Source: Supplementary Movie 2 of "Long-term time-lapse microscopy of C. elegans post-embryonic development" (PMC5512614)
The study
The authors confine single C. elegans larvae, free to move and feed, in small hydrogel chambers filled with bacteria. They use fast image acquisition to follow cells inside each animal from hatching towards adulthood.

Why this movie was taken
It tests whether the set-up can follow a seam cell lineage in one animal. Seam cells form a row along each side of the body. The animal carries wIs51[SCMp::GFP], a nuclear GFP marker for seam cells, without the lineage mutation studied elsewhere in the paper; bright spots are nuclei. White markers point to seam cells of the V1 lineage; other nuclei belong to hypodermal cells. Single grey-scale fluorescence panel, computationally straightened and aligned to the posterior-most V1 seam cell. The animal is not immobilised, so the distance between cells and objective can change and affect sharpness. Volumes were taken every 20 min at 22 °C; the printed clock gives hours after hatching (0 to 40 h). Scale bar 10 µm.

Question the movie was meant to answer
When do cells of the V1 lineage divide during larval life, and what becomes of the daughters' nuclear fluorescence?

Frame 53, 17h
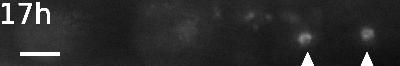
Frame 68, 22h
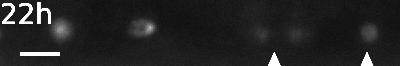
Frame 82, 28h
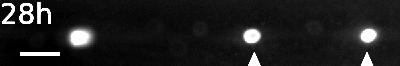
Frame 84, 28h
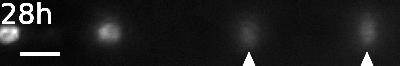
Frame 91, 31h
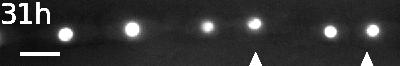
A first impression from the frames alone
The anterior V1 branch enters mitosis first in three successive rounds, and in L4 leads both neighbours. Seen: V1.pa's GFP turned to haze while V1.pp was still a compact nucleus (hour 13). V1.pap was already two faint nuclei at 22 h (frame 68) while V1.ppp was single. V1.papp released its GFP at the start of hour 30 while both V1.pppp and H2's seam cell were still compact. A simple head-to-tail wave would have H2 go before V1.papp, so the L4 order argues against it. Inference: a small timing difference set at the 12 h doubling division may be inherited through two later quiescent periods, or local position or cell size may reset it each round. Known biology predicts stage-linked release from quiescence but does not obviously predict a persistent sister order. This is one animal with 20-min sampling, and only one or two frames separate the sisters. An animal of another genotype filmed in the study appears to run the other way.

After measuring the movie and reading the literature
Front sister stem cell divides slightly earlier
In one filmed worm, the front one of two sister skin stem cells began dividing before the rear one in three larval stages, but by no more than about 40 minutes, and the paper's drawing of another worm shows mostly ties, so a lasting lead is not established.

Seam cells are the stem-like skin cells of the worm larva. In L2 the V1 cell doubles, leaving a front and a rear sister that each divide asymmetrically in L2, L3 and L4. The first reader claimed that the front branch enters mitosis first in all three rounds and suggested an inherited lead.

The inherited part comes out against. In the paper's other wild-type lineage (Fig 2b), 0 of 5 lineages keep a front lead through three rounds; V1 itself ties in L2 and L3 and separates only in L4. No second wild-type movie can test it: Movie 7 does not follow sisters. The mutant Movie 3 shows a tie in L2, the rear-most cell first in L3 and the front-most last in L4, though it has extra seam cells.

The observation itself holds, in one lineage of one animal, 3 of 3 rounds by first mitotic sign. In L2, at frame 41, the front nucleus has become an axial haze while the rear is compact; both have divided at frame 42. In L3, at frame 68, the front cell is two blurred spots while the rear cell and H2 are single. This is the least secure round, since the front cell was already dimmer at frame 67 and frame 69 is poor. In L4, at frame 88, the front cell is haze while the rear cell, H2 and H1 are compact; at frame 89 both V1 cells have divided and H2 has just broken down. Focus does not explain the L2 and L4 hazes. Each lag is under about 40 minutes, and by the paper's rule only 1 of 3 rounds counts as a lead.

Leading H2 is ordinary: the paper reports centre-before-head order and draws it for L4, although its L3 average has H2 slightly early.

What may remain is a weak front-first tendency. By the paper's rule, this movie, Fig 2b and Fig 2e give 8 of 22 pairs front first, 14 ties and none rear first. Three of the six Fig 2b leads also fit the known centre-first order, pairs are not independent, and mutants include rear-first cases, so chance plus that order is as likely. The mechanism is untested. The nearest molecular lead, a Wnt difference between the sisters, says nothing on timing in the passages returned.

The source draws parts of this in Fig 2b-e and apparently shows this animal's L2 event in Fig 2c, without comment on sister order. The deciding test is sister order in the 16 scored lineages, then 2-3 minute sampling.

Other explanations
1. Chance plus the known centre-first order, about 45%. For: 14 ties in 22; three of six Fig 2b leads fit it; s.d. about 0.3 h; one lineage chosen afterwards (3 of 3 has probability 1/8 with no bias). Against: 0 rear-first wild-type pairs; V1 and V2 run against centre-first.
2. Weak front-first bias reset each round, about 45%. For: no rear-first pair in the 22. Against: few resolved pairs. A possible cause is the reported pa/pp molecular difference (PMC13439692); its link to timing is my inference and untested.
3. Lead set at the L2 doubling and inherited, about 7%. For: 3 of 3 here. Against: 0 of 5 Fig 2b lineages keep it through three rounds; V1 and V3 tie twice before leading.
4. Focus artefact, under 3% overall, somewhat higher for L3 alone. Against: see measurements.
5. Simple head-to-tail wave: fails in 2 of 2 comparable rounds here (L3, L4), because H2 goes after V1's front cell. For it: Fig 2d shows H2 slightly early on average in L3.

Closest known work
Nearest: PMC5512614 (opened, source), which draws the same order for some pairs, and V1's front cell before H2 in L4. Left as new: following the order of one V1 pair by nuclear breakdown through three rounds, and counting front-first pairs; the paper does neither in the text read.
PMC13439692 (passages opened): pa and pp differ in Wnt component mRNA and Wnt reporter activity; no division order in passages returned.
PMC6899014 (passages opened): 2-min L2 imaging with POP-1 asymmetry in the symmetric division; no sister order in passages read.
PMC13399346 (passages opened): seam division timing against ecdysis, first two divisions, not sisters.
PMC8327290 (passages opened): L1 order and stage timing.
PMC5690688 (passages opened): 20-min lineages in lin-22; no sister order in passages read.
PMC8105389 (not opened): seam number variability with time-lapse.

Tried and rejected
Defocus as the cause of haze (fits). Duplicate or spliced frames. Movie 3 as matched control (mutant, extra cells). Movie 7 as a second wild-type test (sisters not followed); my first draft wrongly said no such movie was worth checking. H2 against V1.pa in L2 (H2 skips the doubling, not the same round). Fig 2b as the same animal (V1's L3 division at about 18.7 h there, about 22 h here). Fitted volumes for saturated nuclei at frame 88 are lower-confidence.

